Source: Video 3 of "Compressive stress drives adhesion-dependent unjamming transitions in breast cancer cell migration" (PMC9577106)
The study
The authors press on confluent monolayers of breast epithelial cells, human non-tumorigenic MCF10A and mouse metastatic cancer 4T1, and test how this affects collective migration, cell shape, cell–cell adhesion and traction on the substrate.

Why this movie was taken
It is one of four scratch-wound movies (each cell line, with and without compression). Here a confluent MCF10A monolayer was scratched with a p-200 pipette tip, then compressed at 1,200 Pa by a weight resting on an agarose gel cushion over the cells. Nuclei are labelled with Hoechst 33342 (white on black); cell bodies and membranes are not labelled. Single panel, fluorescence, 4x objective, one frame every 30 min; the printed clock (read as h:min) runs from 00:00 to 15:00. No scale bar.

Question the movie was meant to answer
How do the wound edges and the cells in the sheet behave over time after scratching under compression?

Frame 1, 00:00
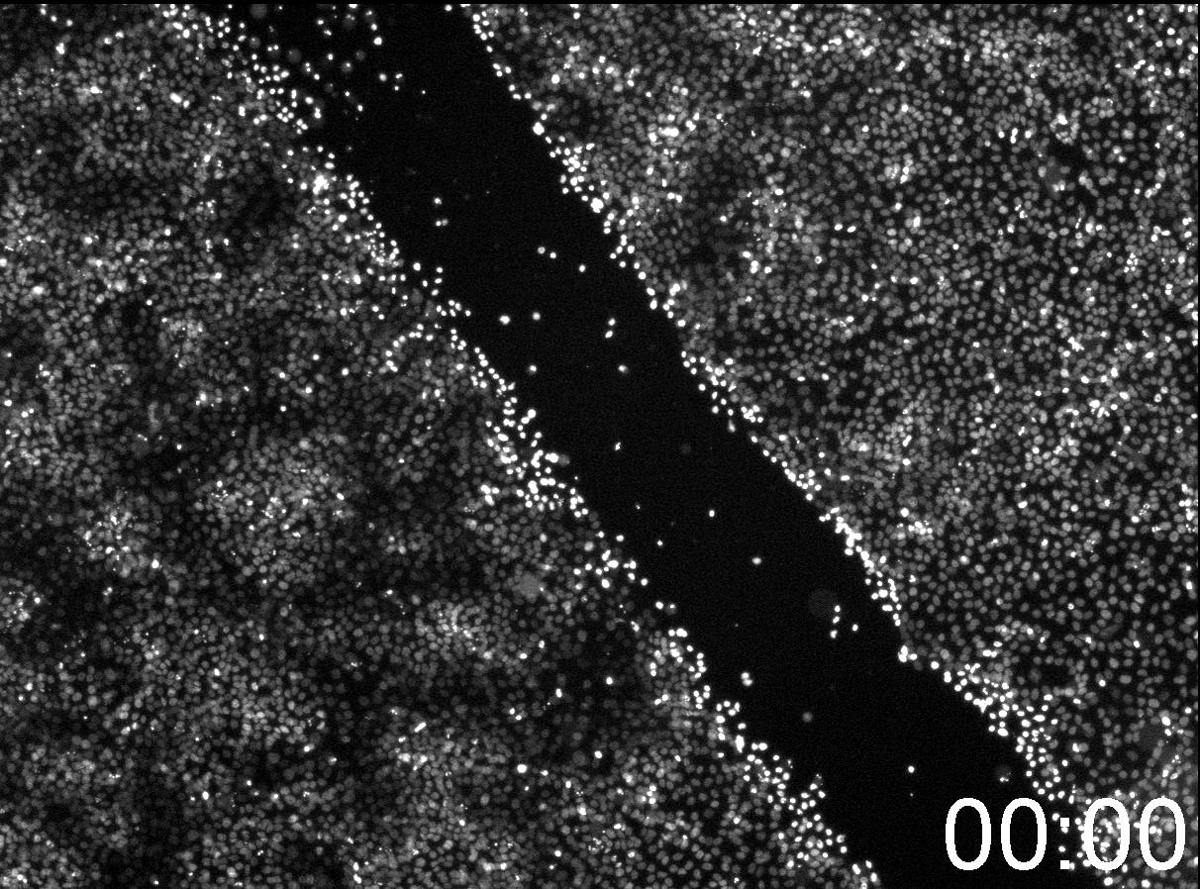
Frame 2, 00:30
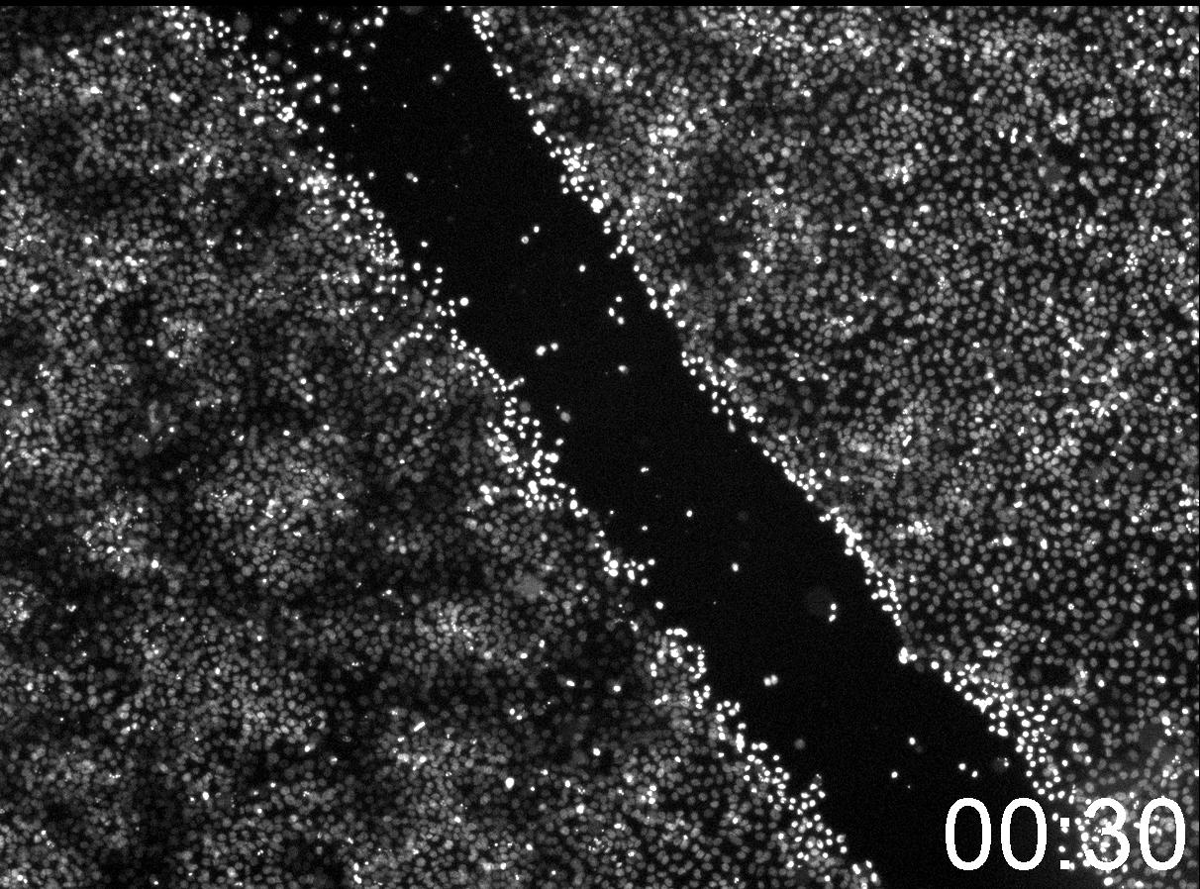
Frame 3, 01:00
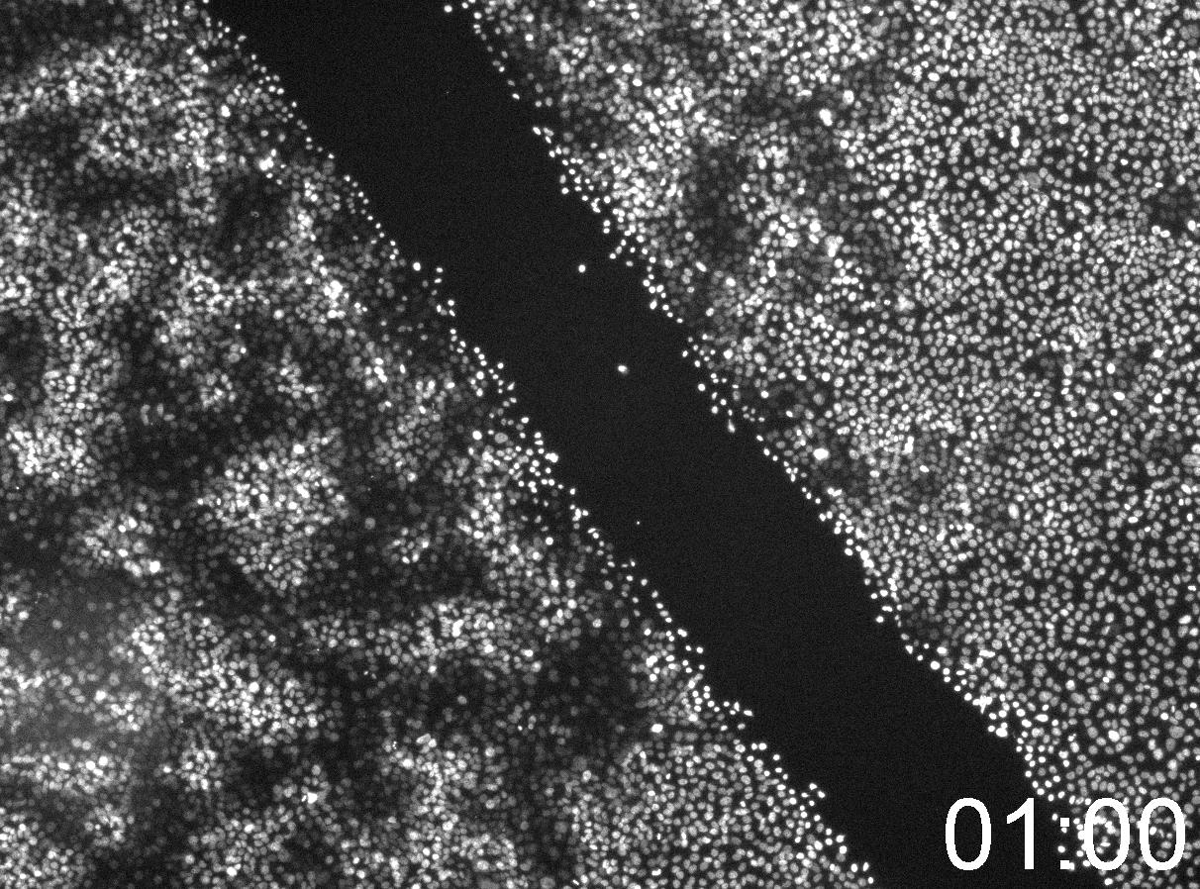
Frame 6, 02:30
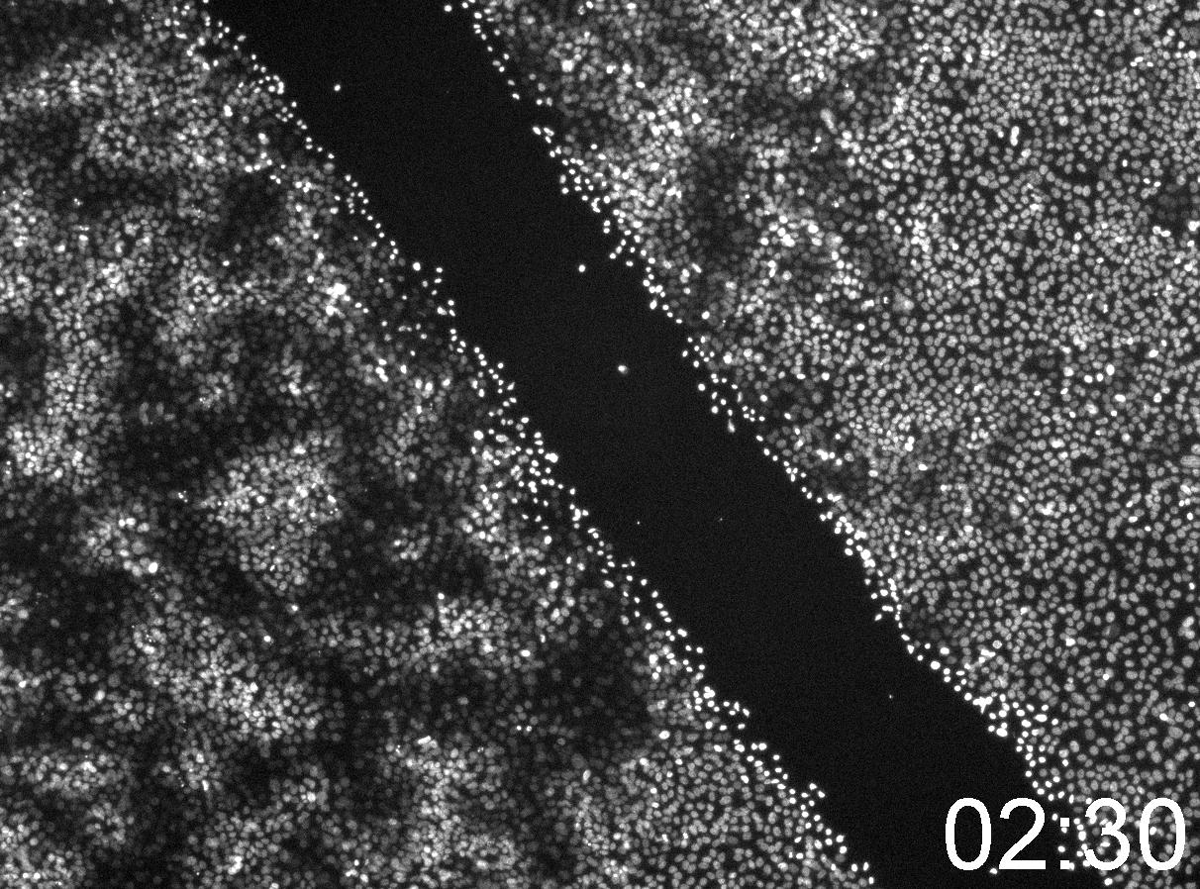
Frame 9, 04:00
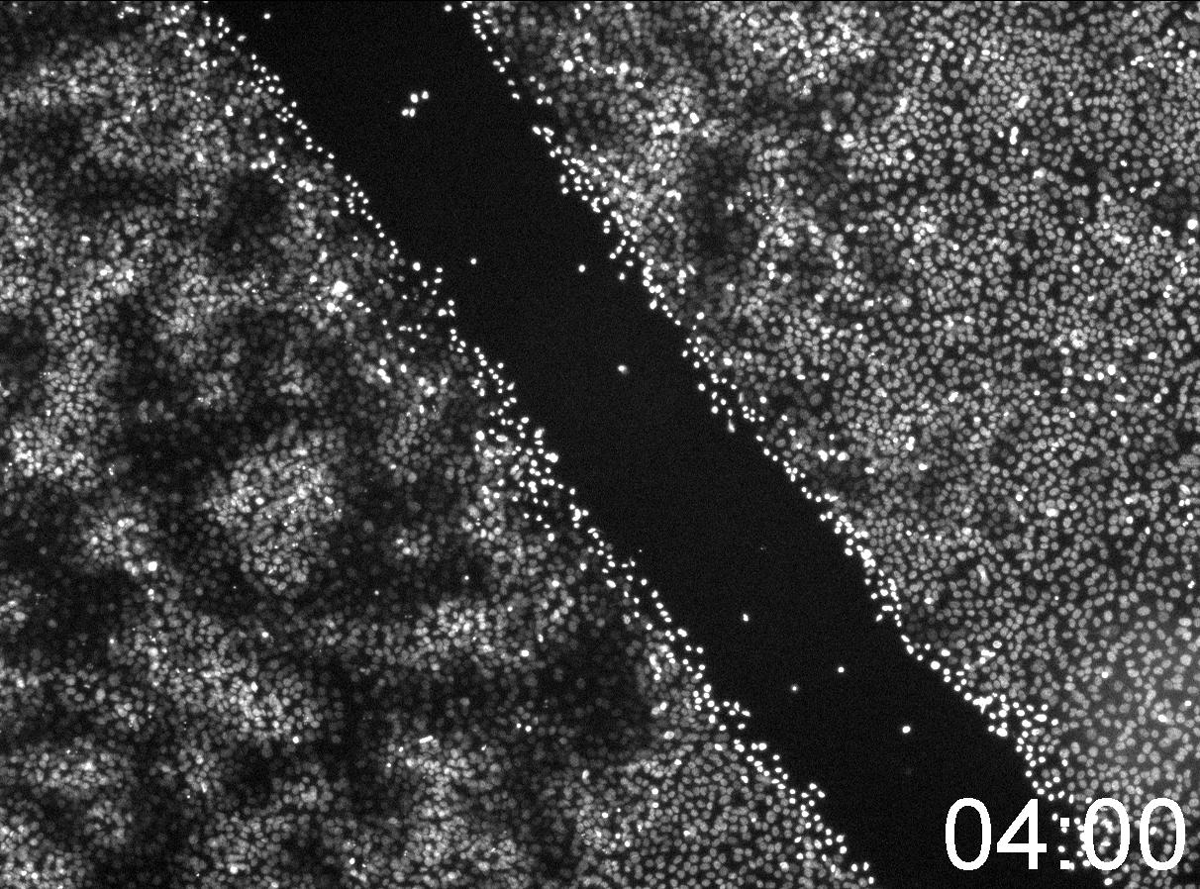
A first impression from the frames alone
The two opening frames belong after the last frame, and drifting loose clumps independently date them. Seen: the jump from 00:30 to 01:00 replaces almost all interior nuclei but leaves the wound outline unchanged. The pale disc with its bright nuclei enters the wound only around 10:30, lodges near the notch by about 12:30, and is absent from 01:00 to 10:00. It is nevertheless present at 00:00 and 00:30 near the same spot. From 12:00 to 15:00 the disc creeps slowly away from the margin, and at 00:00 and then 00:30 it lies a little farther along that direction. A second pale disc lower on the margin at 12:00–15:00 also reappears at 00:00. Inference: the order is 15:00, then 00:00, then 00:30, after an unknown gap. This evidence is separate from the shared fragmented nuclei in the notes. It means the true first hour is not shown, and any quantity normalised to printed 00:00 (loose cells, nuclear brightness, speed in the first step) would use a late time point.

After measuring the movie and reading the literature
Movie's first two frames belong at its end
In this one published wound-healing movie, the two frames labelled as the first half hour resemble the end of the experiment everywhere in the picture and were very probably taken after the last frame, so the movie's printed clock is wrong.

What cannot be tested comes first: there are no raw timestamps, so the cause and the exact gap stay inferred. The claim covers one movie, Video 3.

Compressed MCF10A cells barely move, so most nuclei can be recognised from one half-hour frame to the next. That makes the sheet its own clock. The clock breaks once. From printed 00:30 to 01:00 only 567 of 4,672 nuclei keep their position (chance about 5%), while 2,715 of 4,658 nuclei in the 15:00 frame are found in frame 1. In 34 of 34 tissue tiles both opening frames resemble the last frame more than the third. The best order is 3…31, 1, 2. The same test recovers a late pair planted at the front in 4 of 4 movies and leaves the published start of the other three movies alone. In 32 of 34 tiles frame 1 lies nearer to 15:00 than frame 2; two go the other way.

Floating debris agrees. A pale disc with two bright nuclei, in the wound by 10:00, drifts from x=855 to 850 over frames 26-31 and sits at 837 and 833 in frames 1 and 2; it is absent at 01:00. Loose bright objects number 63 and 62 in frames 1-2, 2 in frame 3 and 51 in frame 31. The first reader was right, except that the disc enters a little earlier than stated.

Similarity decay puts frame 1 about four intervals after 15:00 (IQR 3-5), so about three images are missing.

The source figure fits. Its 8 h panel is frame 18, printed 08:30 (12 of 12 landmarks). Its 0 h panel has a nearly empty wound, unlike frames 1-2, although its landmarks fit frames 3 and 4 equally and frames 5-14 almost as well. Its 16 h panel matches no movie frame. Together with growing debris and a shrinking wound, this argues against a reversed movie.

Against a perfect extension: frame 2's wound area is larger than in frames 26-31 at all four thresholds, and 16.5 h for frame 1 slightly overshoots the stated 16 h.

The consequence is narrow. The paper's statement that these cells are nearly immobile is untouched. Fig. 1C, Fig. 1B and Fig. S1 (roughly 6-11% closure) show no sign of the error, and the movie itself gives 8-11% from frames 3-8 to 26-31. But loose-cell counts, brightness or first-step speed taken from printed 00:00 would be wrong. This is most likely a movie-assembly artefact, not biology. Frame-order checking by similarity is a known idea (PMC12846185).

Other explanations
(1) Printed order true, fast real rearrangement between 00:30 and 01:00: about 0.01. Needs thousands of nuclei and debris to return to earlier positions 14 h later.
(2) Another well or field: <0.01; 2,715 of 4,658 nuclei match at zero shift.
(3) Frames 3-31 played backwards with 1-2 as the true start: about 0.02. Similarity alone cannot exclude it. Against: debris rises from 2 to 51 objects from frame 3 to 31, the wound shrinks in that direction, and the Fig. 1A 0 h panel is frame-3-like.
(4) Focus or display change only: excluded as sole cause; mean brightness does jump 52→82, but nuclear positions change too.
(5) Frames 1-2 from a second run started after the first: same true order; cannot be separated from an assembly error.

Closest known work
PMC9577106 (source, opened): same experiment; its Fig. 1A agrees with the corrected order but the misordering is not stated. PMC12846185 (opened): dashcam forensics that detects inserted, deleted or duplicated frames from frame-to-frame similarity, and cites frame-shuffling detectors; same principle, different material. What is left as new is only the specific fact that Video 3's first two frames are misplaced; the method idea is known. Searches found no correction or comment.

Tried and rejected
Disc template tracking gave false hits and was dropped. One cross-movie script returned nothing; rerun in a check. Matching the 16 h panel to frames 31, 1 or 2 failed. Single-frame wound areas in a check jump by several percent because the background estimate is noisy; its -0.6% figure (printed 00:00 to 15:00) was dropped in favour of averaged areas at four thresholds. The 0 h landmark score was dropped as a frame-specific identifier because 12 of 13 also hit in frames 5-14.

